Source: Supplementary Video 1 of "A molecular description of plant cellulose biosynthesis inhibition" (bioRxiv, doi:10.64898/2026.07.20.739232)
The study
The authors test putative cellulose biosynthesis inhibitors on purified cellulose synthase enzymes and examine how one of them, thaxtomin A (a toxin made by plant-pathogenic Streptomyces bacteria), affects algae and plant seedlings.

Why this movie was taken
It accompanies still images of roots from Nicotiana benthamiana seedlings that grew normally for nine days and were then moved to treatment medium. A single live seedling was submerged in liquid half-strength MS medium in a small coverglass-bottom dish and its root was filmed by transmitted brightfield light on an EVOS M7000. There is no stain or fluorescent marker; dark and light reflect how much light passes through the tissue. Single panel; a printed clock runs from 0 to 540 min in the usable frames. No scale bar is visible. The caption gives only the video number: from the text the treatment is taken to be thaxtomin A (10 µM with 0.5 % DMSO in the related experiments), but the dose and the moment of addition relative to 0 min are not stated for the movie. No untreated control is shown alongside.

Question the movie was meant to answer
Does the appearance of a living root change over hours of treatment, and if so how, when and where along the root?

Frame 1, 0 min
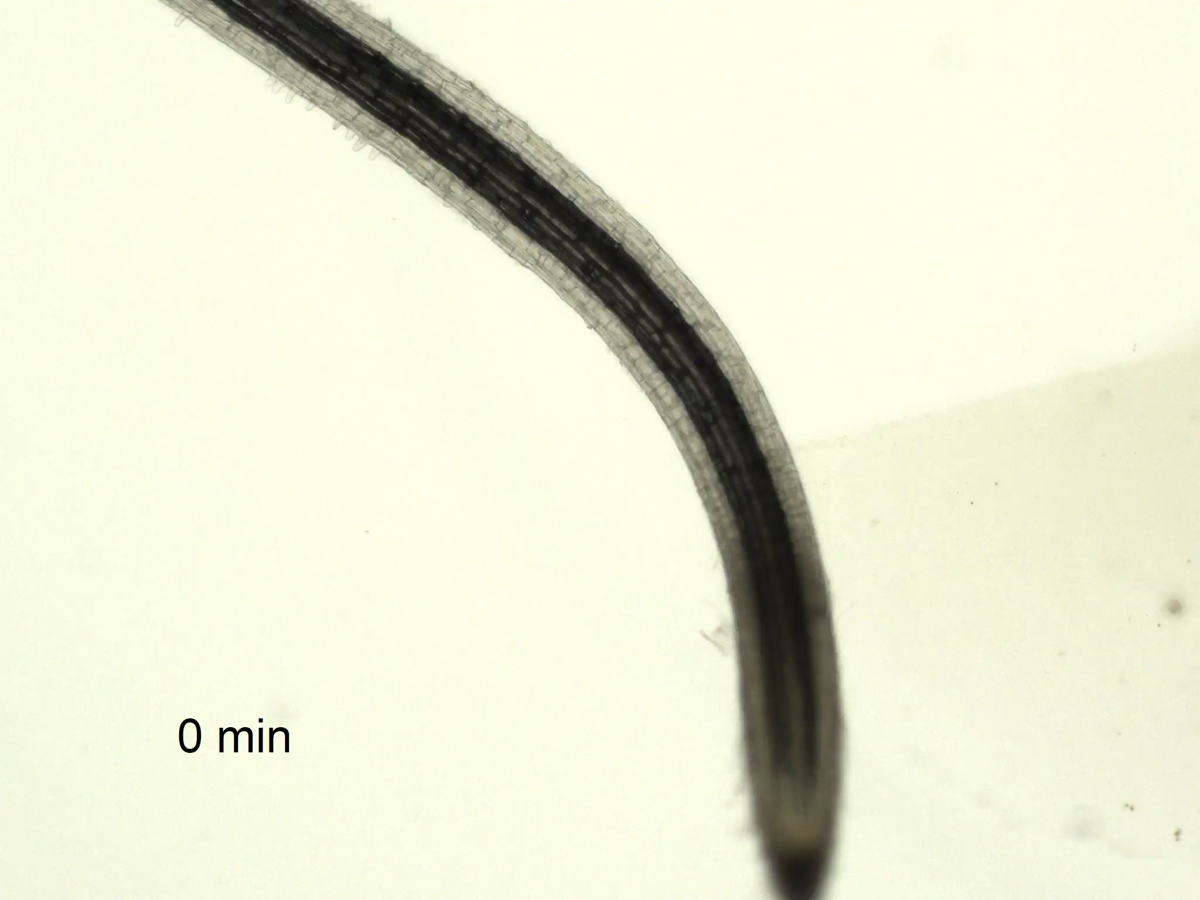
This is the growing end of a seedling root, in which new cells leave the meristem near the tip, elongate and mature further back. Their turgor pushes against walls whose cellulose microfibrils, spun out by cellulose synthase complexes in the plasma membrane, resist sideways swelling and direct growth along the root. In other plants, thaxtomin A lowers cellulose synthesis and causes stunting, swelling and sometimes cell death; the movie asks whether a living root shows such damage, and where it begins.

At 0 min the root looks intact: translucent outer cells, epidermis and probably outer cortex, lie in orderly files with sharp walls, and short hair outgrowths mark the more mature part. The tip end is narrow, unswollen and out of focus, with a dense end, probably meristem and cap, cut by the frame edge.

Inside, a dark core runs along the axis, split by pale lengthwise streaks and fading just behind the tip. Without stain, this darkness means lost light. My guess is that much of it comes from gas-filled channels between inner cortical cells, which scatter light strongly, with the dense stele adding some. If so, flooding of those channels would clear the core. Pigment or dense contents remain possible, and the treatment may already have begun.

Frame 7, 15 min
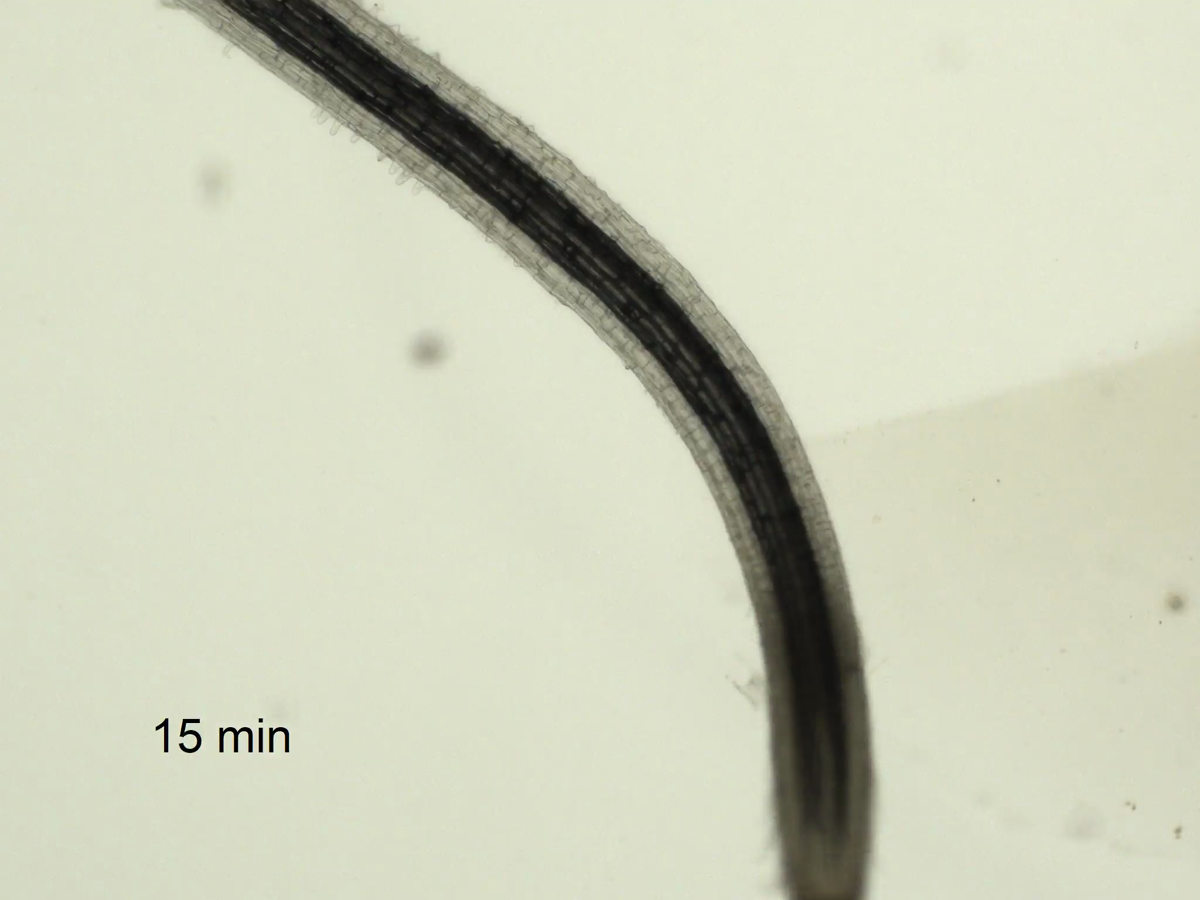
The root has not visibly responded yet. Its outer cell files remain translucent and sharp-walled in the mature part, the flanks do not bulge, and the inner core stays dark with its pale lengthwise streaks. If gas in cortical channels causes that darkness, no widespread flooding has begun. The whole field is dimmer, so the slightly darker tissue is not evidence of a cellular change.

The seedling has slid about half a root width or more tipward, taking the dense end out of view. This is probably settling or drift, not tip growth: the hair-bearing mature tissue moved too, and the distance between the short hairs and the hair-like tuft nearer the tip is essentially unchanged. Growth near the tip would mainly advance tissue ahead of the elongating cells, and that region is now blurred or missing. Fifteen minutes without swelling therefore does not show that cellulose synthesis is unaffected; weakened walls would probably need time and expansion to deform.

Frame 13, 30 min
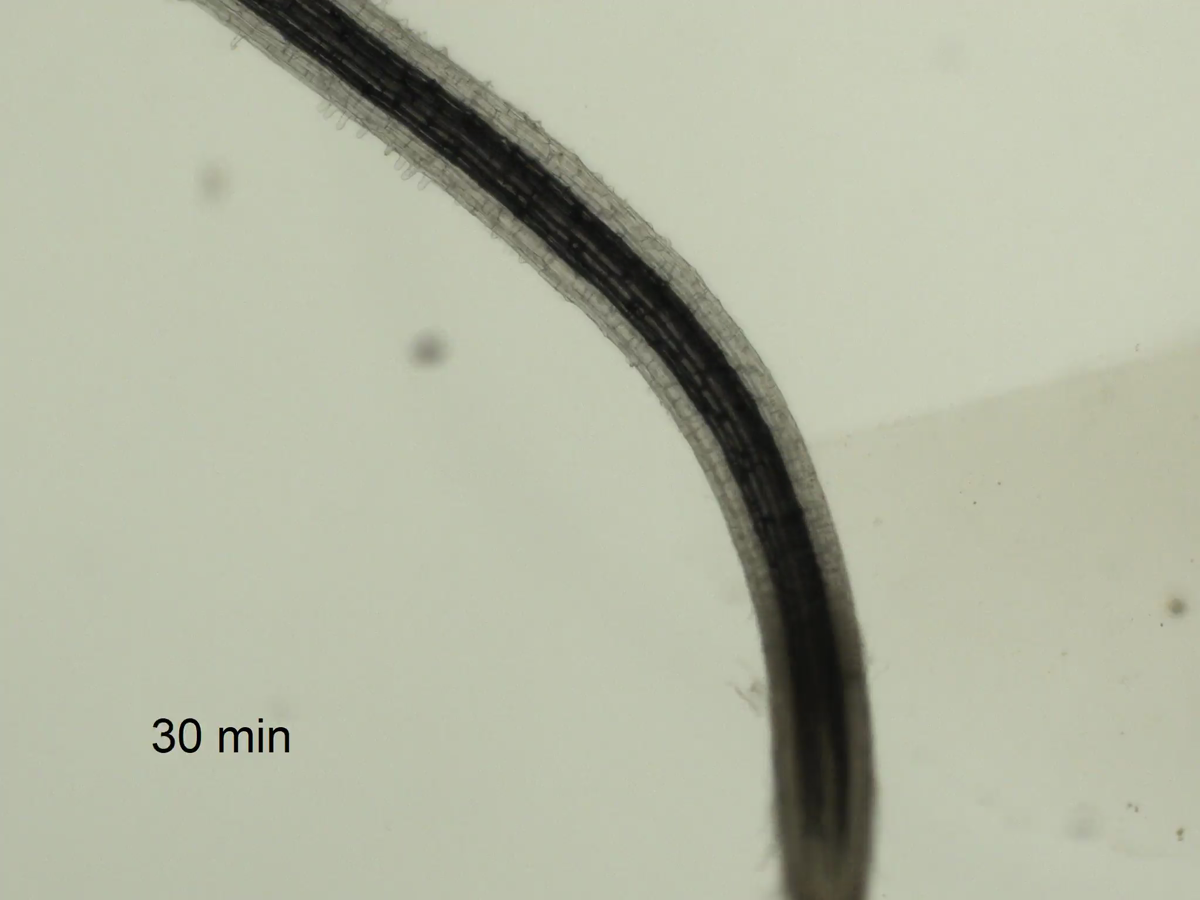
The root still shows no visible response at 30 min. Its outer cells keep their translucent contents and continuous walls, the flanks have not bulged, and the core remains dark to the same width, with the same pale lengthwise streaks. Turgor and wall strength therefore still appear balanced in the mature and elongating tissue in view, and nothing suggests that fluid has entered the presumed gas channels. Cell outlines on the inner side of the bend look crisper, but a slight sideways shift of the whole root and a small focus change explain this better than wall thickening or shrinkage.

The short root hairs have not clearly lengthened. That could mean that they have stopped growing, but slow growth over 15 min would be hard to resolve here, and without an untreated root a pause could not be assigned to the toxin. Reduced cellulose deposition could already be under way, since existing walls would probably hold their shape for some time.

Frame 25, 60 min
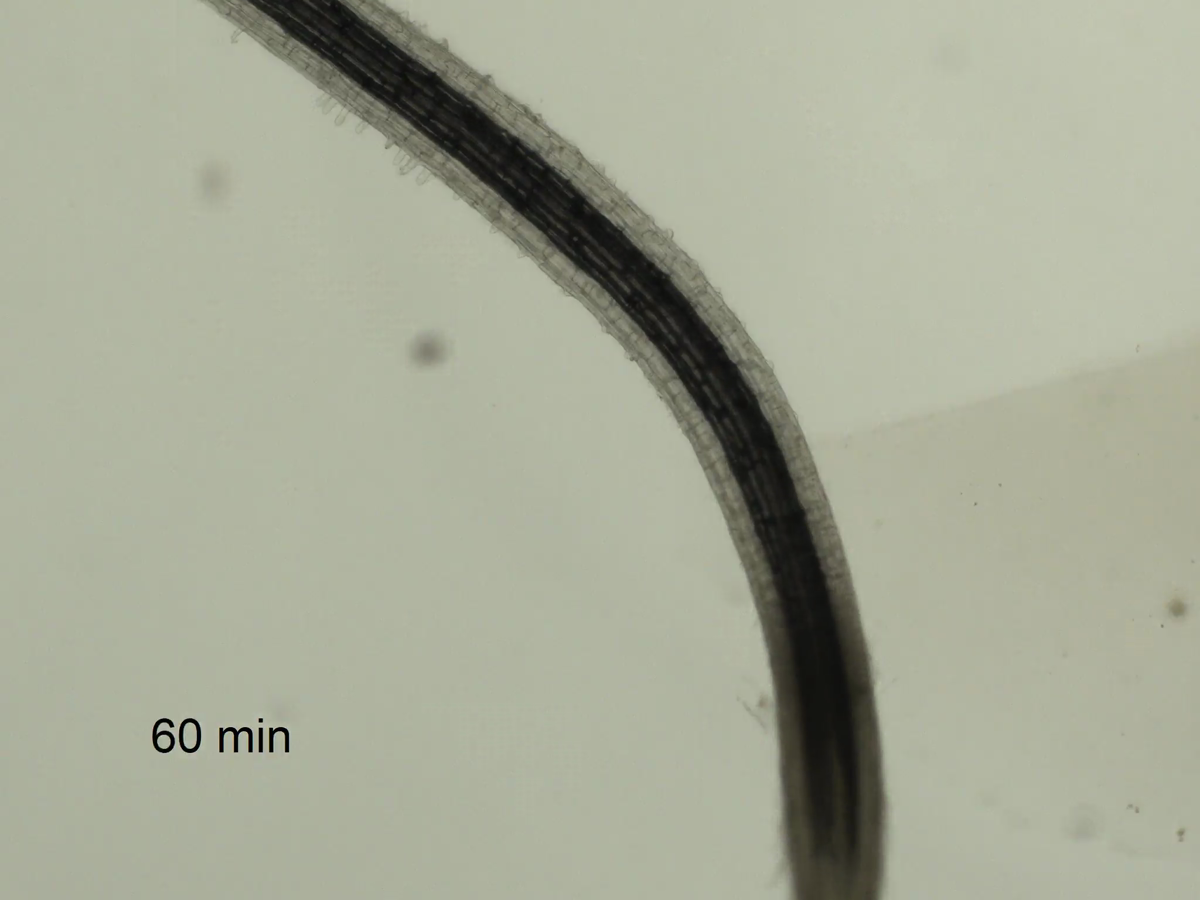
The root is elongating: tissue near the tip moved tipward while the hair-bearing older root moved a little the other way, so together they drew apart by about a fifth of a root width in 30 min. A swing or slide would carry both the same way, so this is better explained by expanding cells between them, pushing the free tip forward and the older root back. The stretch lies around and tipward of the bend, and the flanks have not bulged, as expected when cellulose still restrains sideways expansion. The tip is also out of focus, and some tilt toward the viewing plane could add to the apparent lengthening.

The epidermis may be starting to change too. The outer contour around the bend looked fairly smooth at 30 min; now it carries more small bumps, and individual cell ends stand out more sharply. These could be new root hair bulges or cells rounding outward as their walls yield; a changed focal plane could account for part of this, so it remains a hint.

The existing hairs have not clearly lengthened. The core remains dark and just as wide, with its pale streaks intact, so the presumed gas channels show no sign of flooding.

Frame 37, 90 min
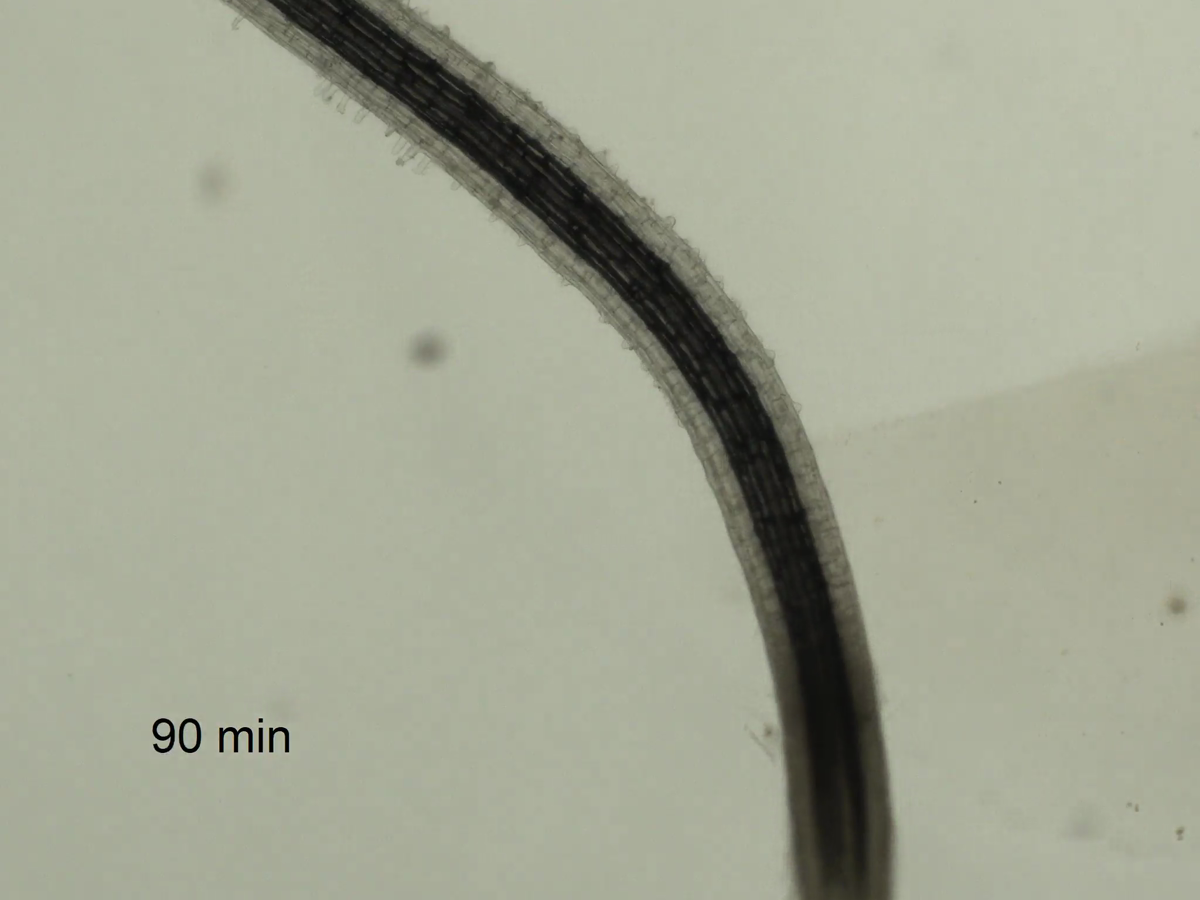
The root is elongating faster, and its epidermis is probably starting new root hairs. The young tissue beside the hair-like tuft and the older hair-bearing root drew apart by more than a third of a root width in 30 min, well above the pace before 60 min. The dark cross-mark in the core lies within the stretching region and stayed almost in place, while tissue tipward of it advanced and tissue shootward of it was pushed back. Cells around the bend and just tipward of it therefore appear to be expanding together. The tip is coming closer to focus, so levelling of a tilted root could exaggerate the gain, but it would not explain why the older part stays unstretched.

The small bumps seen at 60 min have persisted, and several around the outer bend now project a little further. Their spacing and narrow, rounded shape favour hair bulges over general swelling. Hair bulges form where a patch of epidermal wall loosens under turgor; wall weakening by the toxin remains possible.

The flanks have scarcely widened, the older hairs have not clearly lengthened, and the core stays dark and streaked. Lengthwise growth without marked broadening suggests that the walls still restrain sideways expansion.

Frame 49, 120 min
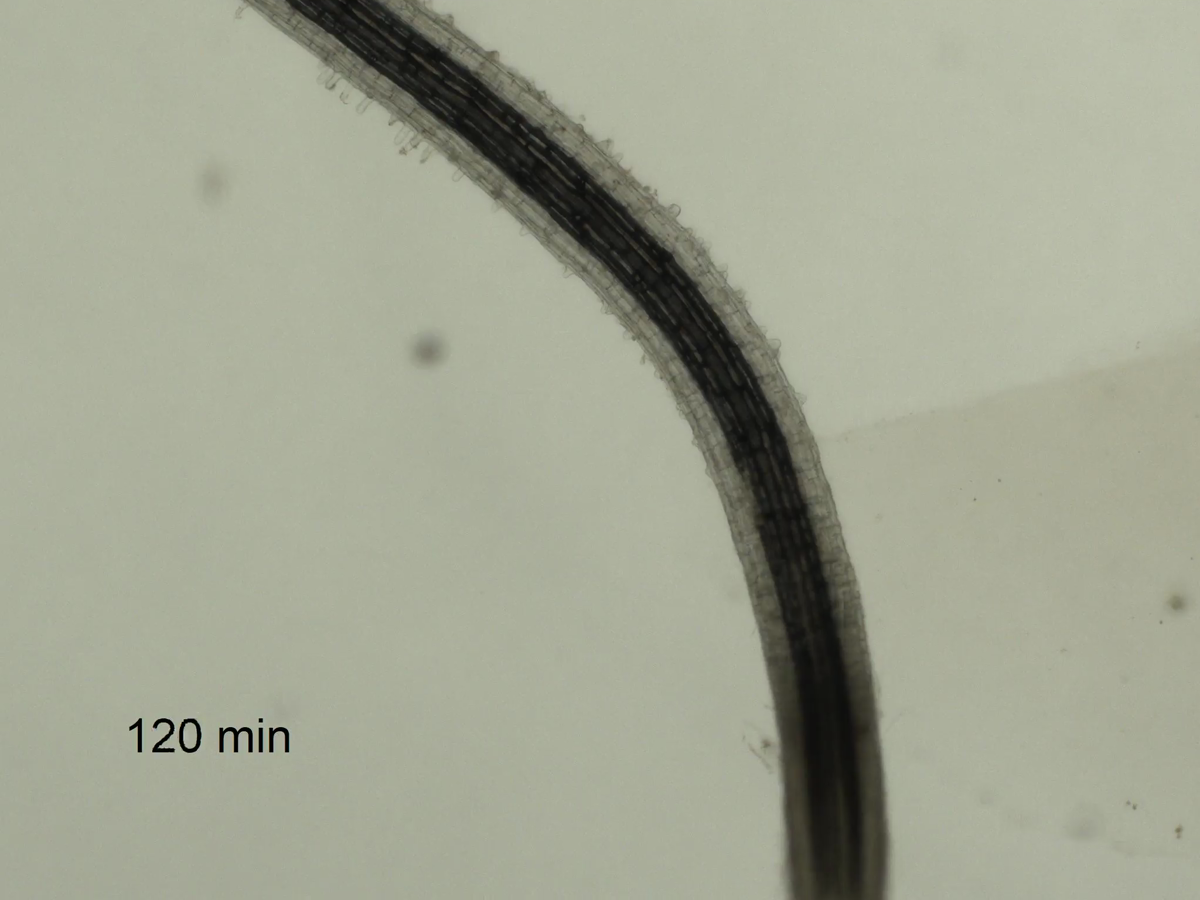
Elongation has dropped sharply. The tuft region and the older root were still separating quickly until about 105 min, but over the next 15 min the gain fell to less than half, and little of it now comes from tissue around the bend; what remains lies further tipward. Tip tissue settling into focus may have inflated the earlier pace, yet so abrupt a fall along the expanding stretch probably means that cells stopped lengthening. Stiffening walls, lost turgor or a stress signal could do this, and without a control the toxin cannot be named as the cause. Widespread browning is not yet visible.

The epidermis is still pushing out root hair bulges. Along the outer bend, bumps now stand out as narrow knobs, one nearly round, and similar small projections are clearer on the inner side. Such discrete outgrowths fit turgor expanding loosened patches of wall, the normal start of a hair; a rounded knob could also mean weak restraint by cellulose, but early bulges are round too. The older hairs have not clearly lengthened, and the flanks remain unswollen.

Just behind the cross-mark, the dark core's inner edge steps inward and looks greyer. Fluid may have entered a channel there, but sharper focus could contribute, so the patch must spread to count as flooding.

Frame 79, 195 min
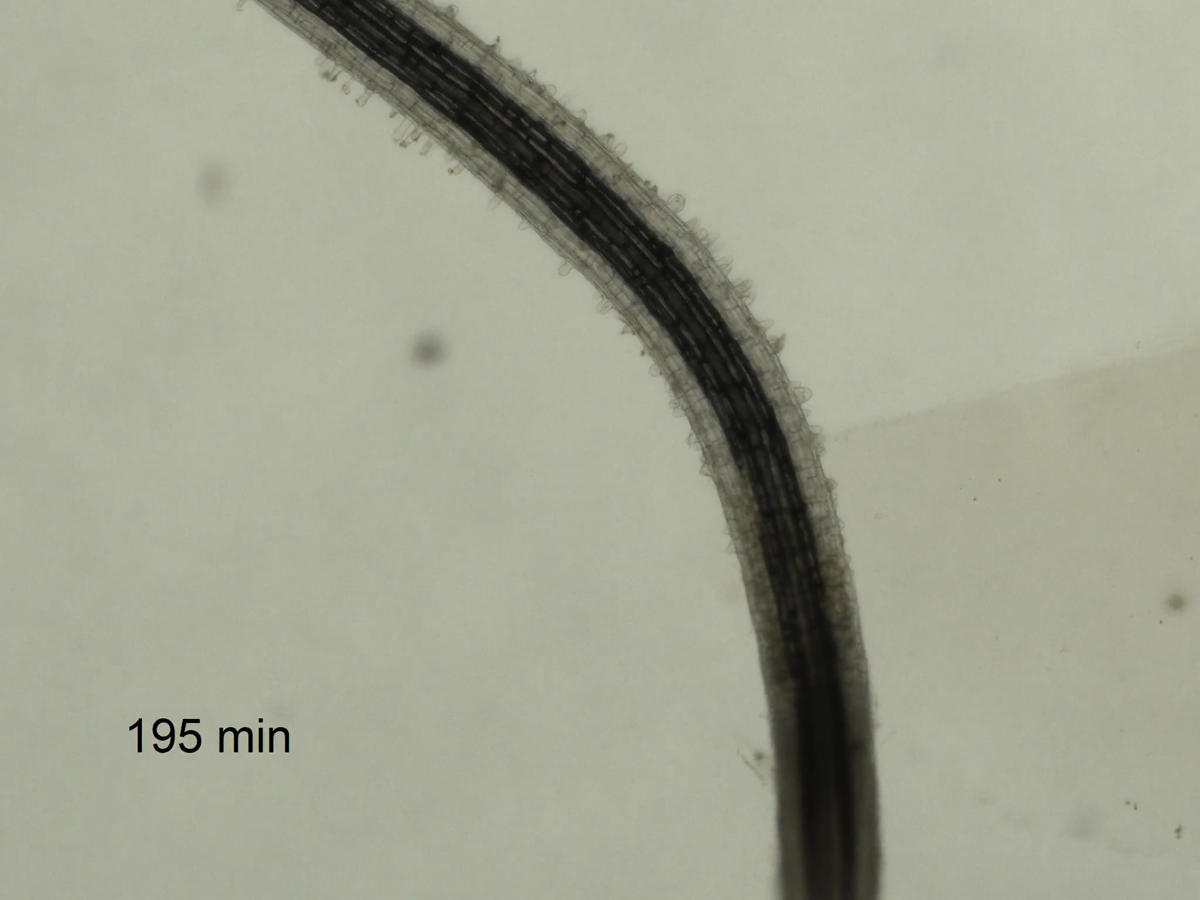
Cells that had been elongating, in the stretch just tipward of the bend, now show the first convincing sign of damage or stress. A discoloured, grainy haze appeared in the outer tissue soon after 120 min, then strengthened and spread to both flanks of the core, while most of the mature tissue stayed translucent. This looks like local tissue browning, probably from stressed, injured or dying cells whose phenolics oxidise. The haze follows the fall in elongation, so growth failed before the tissue visibly browned. Recently expanding cells need new cellulose most, so the location fits wall failure, but thaxtomin is also known to trigger ion fluxes and programmed cell death in other plants (PMC3655924), and no control is shown.

The core's edge there has become ragged and partly greyer, including beside the earlier suspect patch. Local fluid entry is possible, though the overlying haze also blurs this edge.

Hair bulges around the bend are larger, several rounded rather than tubular, so turgor still drives outgrowth there; the roundest has grown clearly since 120 min. The older hairs remain short. Elongation has stayed at its new slow pace, under a fifth of a root width in 75 min and mostly near the tipward edge of the haze, and the flanks have not clearly widened.

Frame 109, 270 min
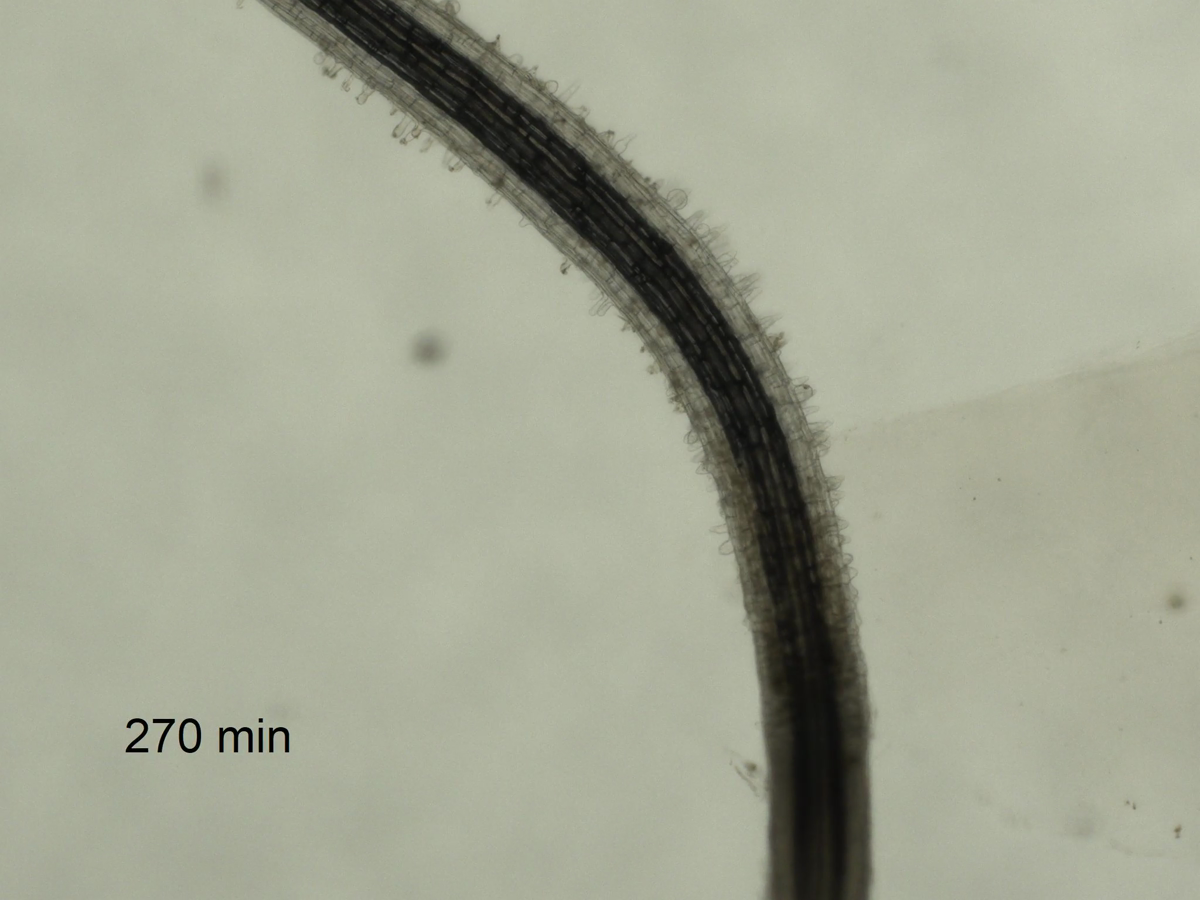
Epidermal cells are now bulging within the discoloured zone itself, so at least part of its outer layer is still alive and under turgor. Rounded, thin-walled domes emerged on both flanks, were distinct by about 225 min and persisted, extending the row of outgrowths tipward. They could be hair initials forming unusually close to the tip because elongation has slowed, or cells ballooning where cellulose no longer restrains the wall. Solanaceae are thought to let any epidermal cell form a hair, so crowding alone does not settle this.

One cell shows that such outgrowths can fail suddenly. A pale, swollen bulge on the inner side of the bend was intact at 225 min and a shrunken dark knob at 240 min. Collapse within a single 15 min step fits rupture or abrupt loss of turgor.

The grainy haze spread tipward into younger tissue. On the inner flank it also spread shootward into the bend, by about a root width; the outer flank lagged. It thus covers tissue that was elongating an hour or two before browning began. Turgid domes within it make a uniformly dying zone unlikely; injury may be patchy or involve deeper cells.

The core's edges look greyer under the haze, but its centre stays dark. The root still lengthens slightly, near the tipward edge of the haze, and has widened there only by about a twentieth.

